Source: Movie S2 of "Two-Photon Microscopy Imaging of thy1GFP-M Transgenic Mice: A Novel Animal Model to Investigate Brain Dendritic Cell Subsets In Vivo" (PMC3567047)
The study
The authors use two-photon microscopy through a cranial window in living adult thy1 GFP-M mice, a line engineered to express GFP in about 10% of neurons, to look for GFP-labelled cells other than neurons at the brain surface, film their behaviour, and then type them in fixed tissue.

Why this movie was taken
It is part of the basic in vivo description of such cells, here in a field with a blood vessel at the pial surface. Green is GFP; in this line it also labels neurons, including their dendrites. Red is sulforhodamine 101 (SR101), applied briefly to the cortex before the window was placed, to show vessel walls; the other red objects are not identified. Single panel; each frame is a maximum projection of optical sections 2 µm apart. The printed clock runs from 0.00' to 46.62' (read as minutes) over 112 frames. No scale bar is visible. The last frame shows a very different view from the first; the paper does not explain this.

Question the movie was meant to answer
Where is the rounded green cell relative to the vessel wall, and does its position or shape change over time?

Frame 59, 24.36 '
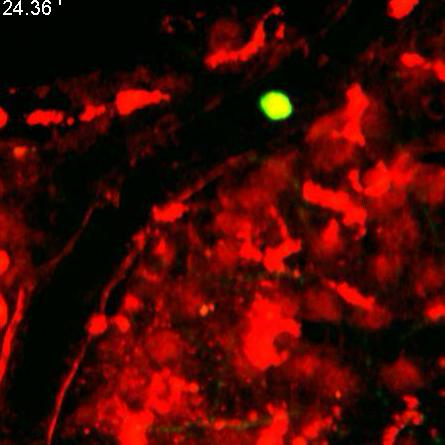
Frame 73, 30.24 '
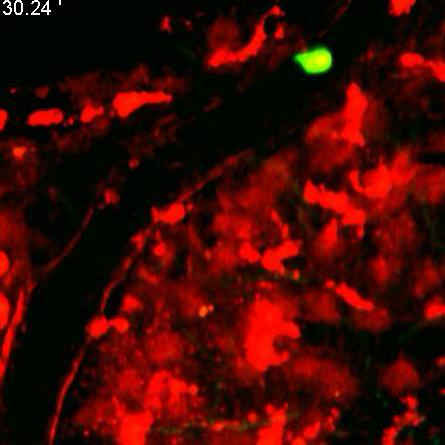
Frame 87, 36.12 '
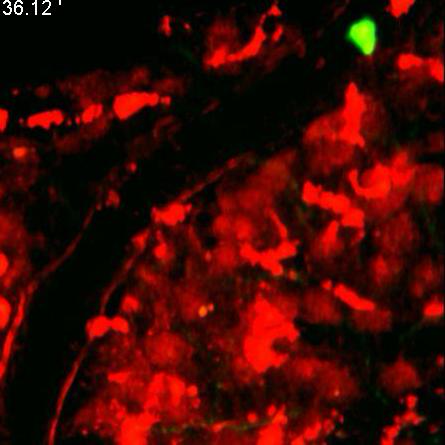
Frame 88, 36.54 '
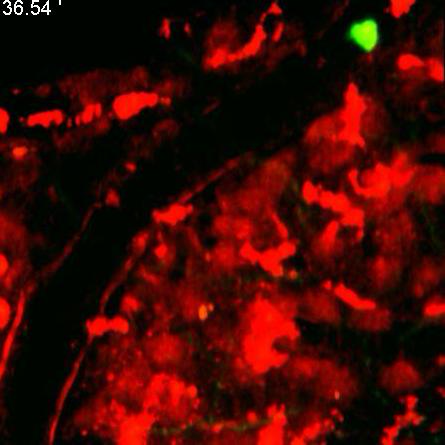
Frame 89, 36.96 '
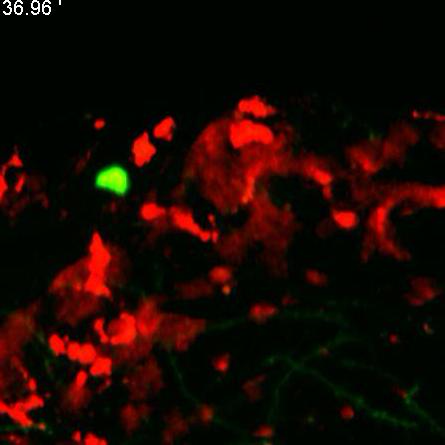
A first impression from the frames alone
The cell's long axis and projections are not held along the vessel, which may favour the outer vessel face. Seen: a pointed tail at frame 73 shortens, then a narrow end points across the vessel around frames 80-86 while the body still advances along it; it is partly withdrawn by frame 89. Established: cells gripping the inside of a flowing vessel feel shear that tends to align or drag weakly held parts. Inference: a free transverse projection fits low shear, so the cell could be crawling in the subarachnoid or perivascular space. Slow local flow or a stiff, adherent pseudopod could also explain it.

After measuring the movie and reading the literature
Crawling vessel cell briefly turns sideways
One glowing immune cell creeping along a brain-surface vessel changes shape and for about three minutes points its narrow end steeply across the vessel, but this does not show which side of the vessel wall it is on, because white blood cells inside vessels are also known to move across the flow.

The test that would decide this, plasma dye and an endothelial label seen from the side, cannot be run on these projections, and no other movie opened shows a cell in a visible vessel (0 of 3). What follows concerns one cell in one movie.

The shape change is real. Moving along the dark band, the cell draws out a pointed rear tail, greatest at frame 76, when it is 1.9 times longer than wide. The tail shortens, a corner forms at the lower right by frames 79-80, and this becomes a narrow lower end. At frames 82-88 the long axis is 74-84 degrees from the cell's path. Measured instead against the vessel, the angle is 60-72 degrees, steeply oblique rather than square across, and the vessel axis is poorly defined there. The turn survives four thresholds and is not drift. The jump between frames 88 and 89 stays on the same tissue, so the withdrawal is a fair comparison.

Several measurements weaken the finding. The extra reach is only two to three pixels and the tip travels with the body. Sideways is the exception: 51 of 82 elongated frames lie within 30 degrees of the path.

The inference to the outer vessel face does not follow. Luminal neutrophils move mostly with or perpendicular to flow (PMC4007766), and reviews describe perpendicular motion for monocytes too. These are tracks, not protrusion angles, so they remove the argument's force without proving the lumen. Flow was not recorded. The cell above the pia in Movie S1 also makes protrusions, so shape change is expected on either face.

The authors call the cell rolling inside a vessel. Figure 1B prints both shapes without comment, and its side view draws the cell just under the pia, which speaks against free subarachnoid space but not against a perivascular place. Over most sampled frames the cell overlies dark band, but at frames 97-101 it overlies red bodies, and projection cannot separate in from on. 'Rolling' is probably the wrong word: the path is nearly straight at about 2-3.4 micrometres per minute, depending on whether the figure bar or the published cell size sets the scale. That is inference.

I conclude: seen, one crawling leukocyte changing shape; inferred, active repolarisation; untested, flow and wall side, roughly 55 to 45 for the lumen. The sideways end should not move that estimate.

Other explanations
1. Outer vessel face, low shear (first reader). For: free shape change; slow; the S1 cell above the pia sends out longer protrusions (ratio up to 2.66). Against: luminal leukocytes also travel sideways; side view under the pia. As location about 45%; as something this shape establishes, under 10%.
2. Inside a vessel with slow or no local flow. For: the window and topical dye could disturb flow; flow is unrecorded. Against: nothing measured. About 15%, overlapping the best explanation.
3. Passive rolling or tumbling. For: the authors' word; the axis rotates. Against: the outline changes form, and by the figure bar it moves about 2 um/min, whereas patrolling monocytes are already described as 100-1,000 times slower than rolling cells. About 5%.
4. Tilt in depth, motion during the stack, or saturation. For: 40-50% of cell pixels saturate; a maximum projection cannot show tilt; excess reach is only 2-3 px. Against: persists over frames 82-87 and four thresholds. About 10% as sole cause.
5. Contact with the opposite wall or an obstacle. For: dim red material beside the tip at frames 82-86. Against: the tip moves with the body. About 15%, compatible with the best explanation.

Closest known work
Nearest: PMC4007766 (opened). Luminal neutrophils in cremaster venules moved mostly with or perpendicular to flow, 10.4 um/min. Same: movement across the vessel on the luminal face. Differs: tracks not protrusion angle, inflamed muscle, faster. Left as new: only the angle of one cell's narrow end in one pial vessel, wall side unknown.
PMC5742122 (opened): review; upstream and perpendicular motion for monocyte patrolling and neutrophil crawling; 9-36 um/min in healthy vessels. Differs: faster, other tissues.
PMC8485030 (opened): review; patrolling monocytes alternate elongated and round forms, microvascular crawling independent of flow direction. Differs: meandering, here nearly straight.
PMC5332504 (opened): CX3CR1-GFP cells crawl inside spinal cord vessels, 20-35% against flow. Differs: no shape angle, immunised or EAE mice.
PMC10503216 (opened): neutrophils crawl with and against flow on cultured endothelium.
PMC3603207 (opened): luminal neutrophil crawling; no shape angle in passages read.

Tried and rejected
Drift: at most 1.7 px. Threshold: direction stable over four. Splice 88/89 as cause of retraction: rejected, same tissue. Anchored tip: rejected, it moves with the body. Path as stand-in for vessel axis: overstated the angle; a separate vessel-axis estimate lowered 74-84 deg to 60-72 deg. Red content of the cell as a dye-access test: not interpretable because of overlap and possible bleed-through, green saturated. Disappearance at frames 110-112 as release into flow: not shown; the cell shrinks and dims over 104-109 and a faint patch remains near (197,110), so leaving focus fits as well. Scale: bar read by eye, about 0.20-0.22 um/px, makes the cell (about 29 px) near 6 um, below the paper's 8.0-9.9 um means; if the cell were 9.9 um, speed would be about 3.4 rather than 2 um/min. Luminal control: none in S1, S3, S4. Searches for protrusion direction under flow gave no closer match among returned titles.

